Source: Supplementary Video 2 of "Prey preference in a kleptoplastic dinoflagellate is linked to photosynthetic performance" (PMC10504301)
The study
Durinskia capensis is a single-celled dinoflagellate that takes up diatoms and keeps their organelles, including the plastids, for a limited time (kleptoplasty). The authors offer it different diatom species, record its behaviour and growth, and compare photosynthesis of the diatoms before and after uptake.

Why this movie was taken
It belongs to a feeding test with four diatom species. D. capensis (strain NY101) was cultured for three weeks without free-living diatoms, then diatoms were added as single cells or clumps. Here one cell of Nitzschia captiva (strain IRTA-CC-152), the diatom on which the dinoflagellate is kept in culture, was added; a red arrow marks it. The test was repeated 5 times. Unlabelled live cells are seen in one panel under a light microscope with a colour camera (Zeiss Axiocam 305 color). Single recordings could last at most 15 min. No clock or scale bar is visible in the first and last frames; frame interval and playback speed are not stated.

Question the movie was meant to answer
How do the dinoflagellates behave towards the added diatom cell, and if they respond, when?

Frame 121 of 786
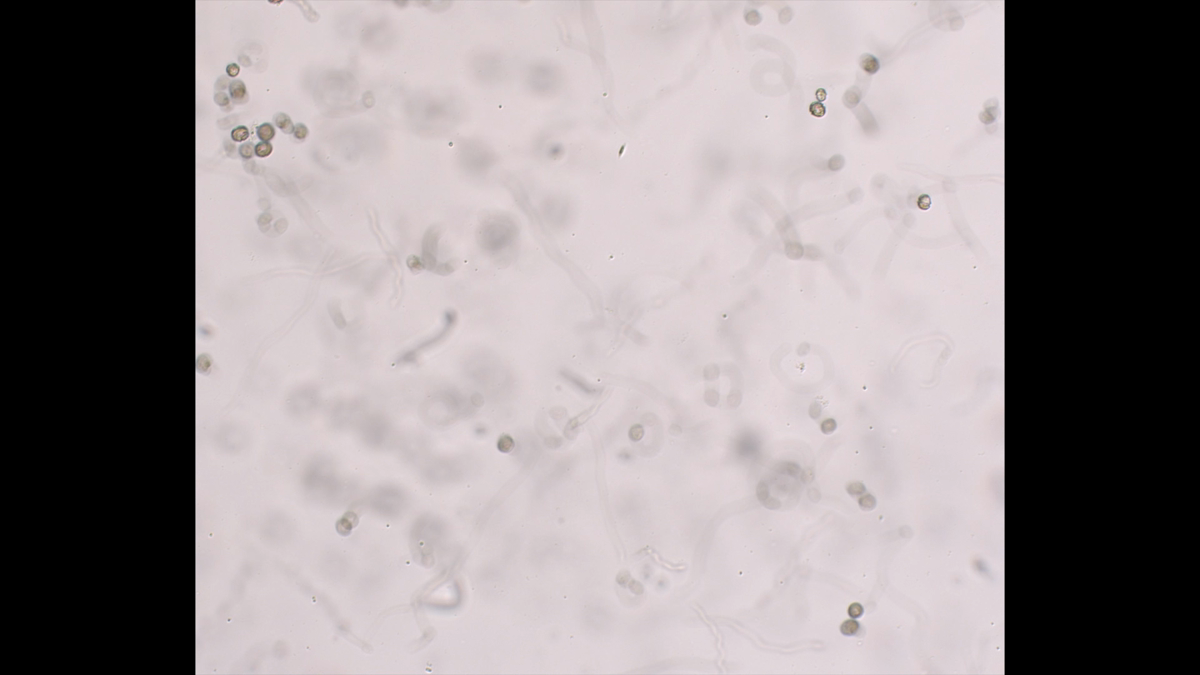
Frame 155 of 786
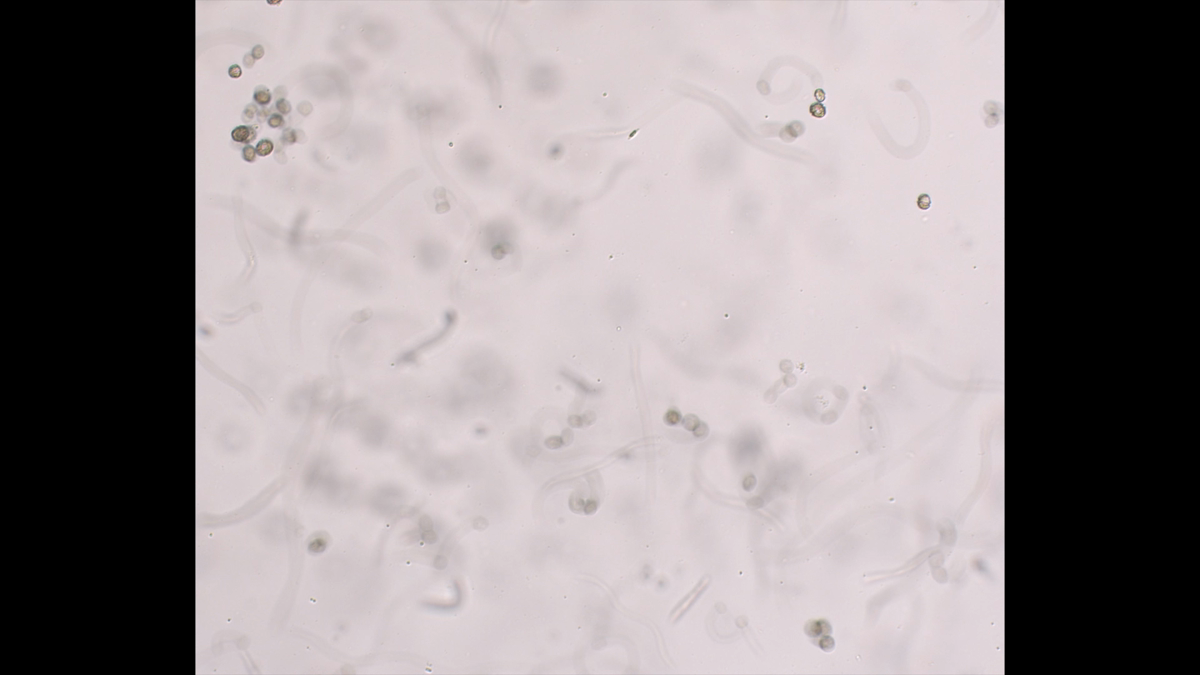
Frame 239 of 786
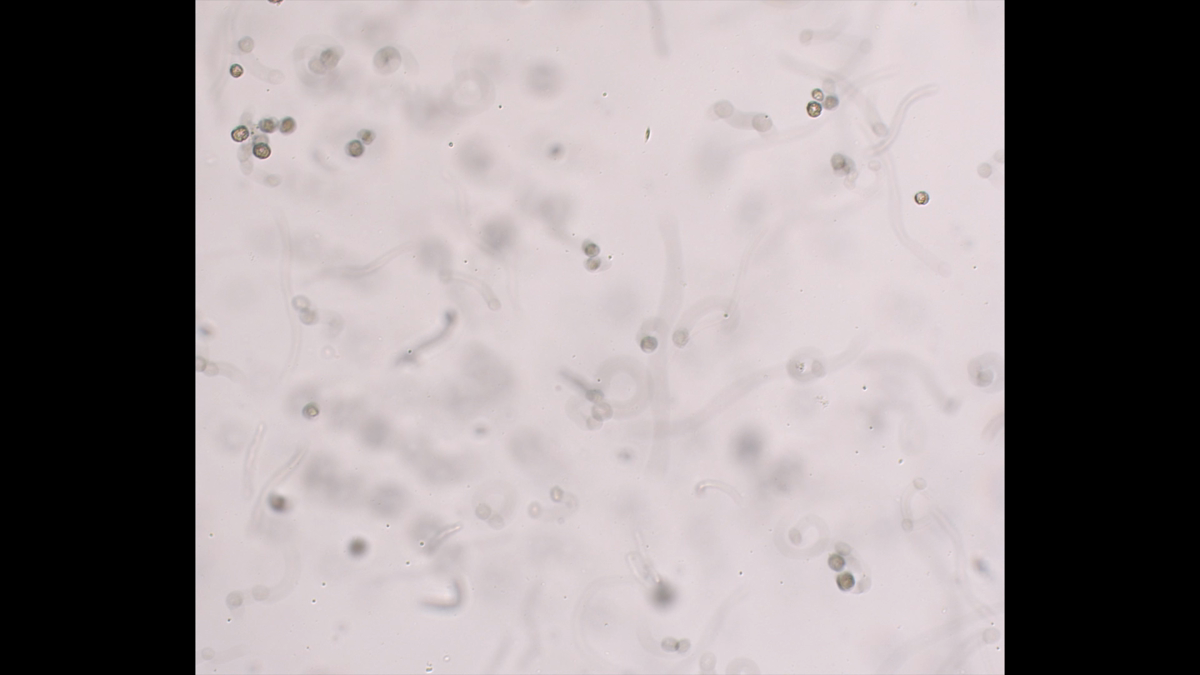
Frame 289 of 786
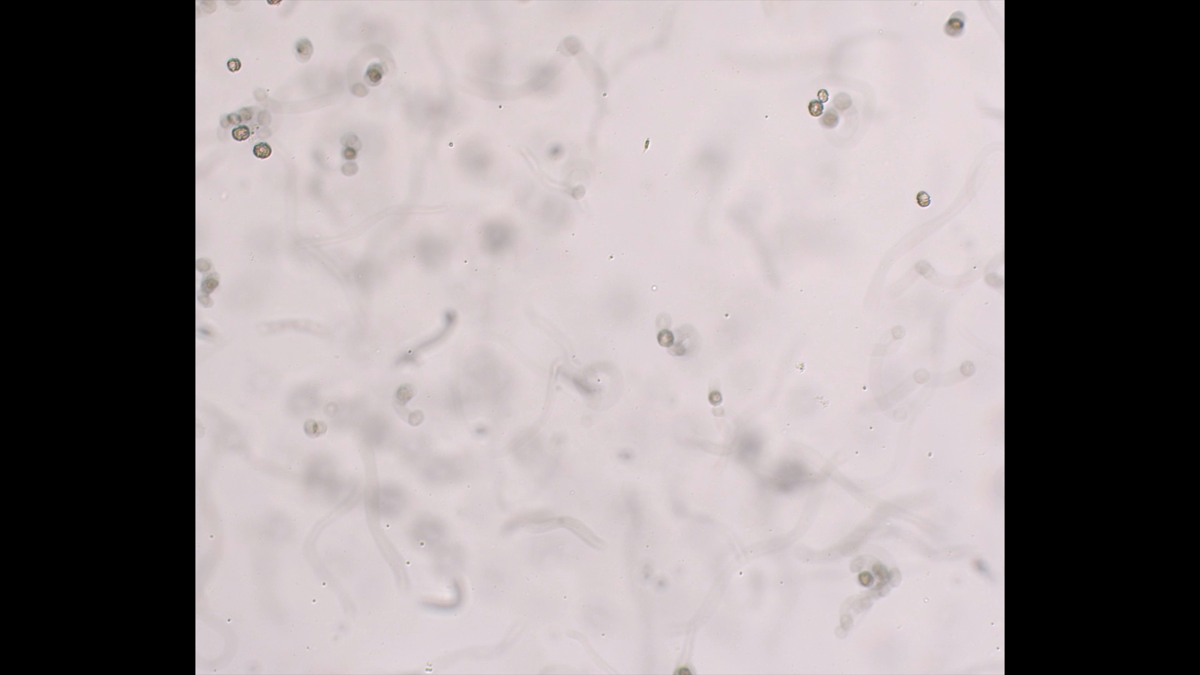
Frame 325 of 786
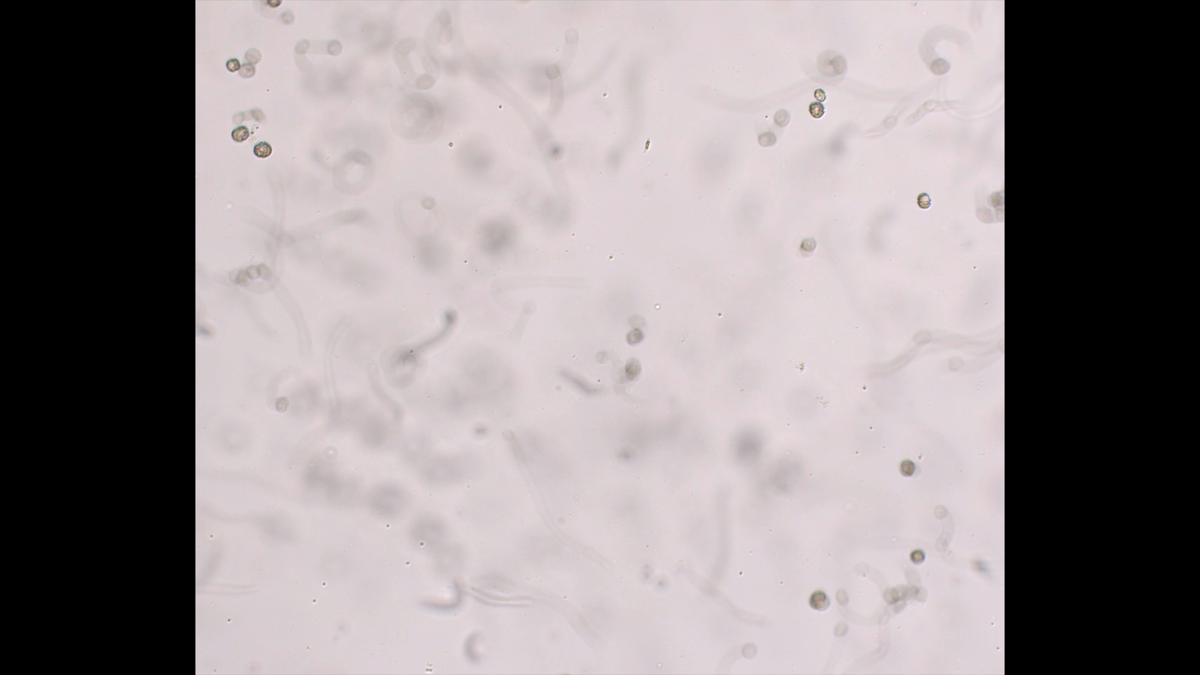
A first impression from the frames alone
A long-lived gathering seems to creep across the field, as if its centre moves. From about frame 121 a pair, then a bunch of several cells, keeps loosening and re-forming in this region. Judged from the contact sheets, its centre shifts several body widths, first upward and then mainly toward the right edge, while the resting pair, the single resting cell and the ring residents stay fixed. Stage drift therefore cannot explain it. My notes treated it as nearly one spot. Inference: the cells may be following a slowly moving source, such as an unseen gliding diatom or a slow, leaking or sexually active dinoflagellate, or the group may wander because members attract one another.

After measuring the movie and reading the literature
A wandering gathering of dinoflagellates with no visible prey
In one movie, away from the diatom that was offered, a loose and reshuffling group of dinoflagellates lasted most of the recording and its centre shifted by about seven body widths, but the path includes a takeover by a neighbouring group, is no straighter than an undirected wander, and its cause cannot be told.

Two limits come first. The wandering is not shown to be directed: random directions give an equal net shift in 23% of draws. And the cause cannot be tested in this movie.

In this test starved Durinskia capensis were offered one Nitzschia captiva cell. Far from it, at lower right, a gathering lives for most of the movie. Its centre does shift. The background is steady to 0.15 px, and two other sites, the attackers on the diatom and a top-edge gathering, stay put. The lower-right centre goes from about (597,564) to (719,566), then to (708,537); a cell is 16 px wide. Two stretches, 217-343 and 469-641, are continuous and agree between even and odd frames; in between there is no horizontal trend, and after 641 it turns back.

The reader's 'upward' shift is something else. Two groups sit side by side from 181 to 229, and the upper, newer one takes over. The second jump, at 345-361, also follows two coexisting groups. So the creep is drift plus handover.

What is at the centre? No diatom rod was noticed in the zooms. In 2 of 211 frames no parked cell is present, only circular trails around an empty middle; the attackers are dark in 51 of 51. In the other 209 frames some parked body is present. Strict linking gives chains of at most 14-18 unique frames, against 76 for the attackers, but linking at about one cell width joins much of the later movie. A slow cell that leads the group after about frame 380 is therefore not excluded.

The best reading, by inference, is a self-renewing gathering whose members settle beside each other. A leading dinoflagellate, perhaps leaking or mating, and a transparent cue remain open. During 551-700 the gathering outweighs the attack on the diatom in 48 of 50 frames, but in 0 of 17 later ones. It is not unusual for density: other sites match or exceed it in 12 of 17 windows.

Video 3, with another diatom, shows one brief gathering near shifting cells, so such groups do not need N. captiva. The lasting, shifting centre was seen in this movie only.

The paper reports attacks on added diatoms and their delay, not these groups (Figs 1, 4, 5). Accumulation and circling at a chemical source is known in other dinoflagellates. This is a modest case from one recording. Higher magnification with chlorophyll fluorescence, in starved culture without prey, would decide.

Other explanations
1. A slow, leaking or sexually active dinoflagellate leading the group, at least after frame 380: about 25%. For: parked cells that shift with the group (497-571, 571-611, 629-685) and loose-gate chains from 349-433 onward. Against: strict chains are short, and no parked body in 221 and 377. Mating cannot be judged at this magnification.
2. A diffuse or transparent cue (lysate of a burst cell, tiny fragment): about 20%. For: rings around an empty middle, the run at 469-641. Against: reversals, neighbours show no common shift. A bright particle near the group at 401-447 moves separately. Cannot be tested in this movie.
3. Unseen gliding diatom: about 5%. The marked diatom shows as a dark rod before it is attacked; no rod was noticed in the zooms, but it could be hidden beneath cells.
4. Random membership or separate groups only: about 5% for the whole path; it explains the two jumps, not the two stretches that agree between even and odd frames.
5. Stage drift, focus or blending artefact: under 2% (controls); focus changes briefly near 167-169.

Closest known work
Nearest: PMC11283757 (opened by keyword). Three other dinoflagellates accumulate at a DMSP point source, Oxyrrhis in circular, convoluted tracks. Same: local accumulation with circling. Different: artificial fixed source, other species.
PMC10504301 (source, opened): attacks on the diatom only.
PMC6642167 (opened by keyword): one or two D. capensis attached to a diatom and feeding by peduncle; no gathering without prey in the passages found.
Other search hits were seen as titles and openings only. Swarm feeding on damaged prey in related dinoflagellates is remembered, not found here.
Left as new: only the description, in one movie, of a gathering without visible prey whose centre wanders.

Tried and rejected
Directed movement: not supported by the random-direction test (23%, 47% without the first step). 'No body at the centre': narrowed to 2 of 211 frames. 'No single cell can lead': withdrawn, since loose linking spans much of the later movie. 'Larger than the attack on the diatom': holds for 48 of 50 frames in 551-700 but 0 of 17 in 701-749. 'Densest place by chance': a comparison with random places was biased, as the group was picked for being dense; other sites match or exceed it in 12 of 17 windows.
The mean-shift tracker wandered before frame 110 and jumped at 181 and about 355. An automatic track of the marked diatom locked onto a fixed spot, so its gliding speed could not be compared. The single resting cell failed as an 'always dark' control in 2 frames, cause unchecked. No real time or length units.

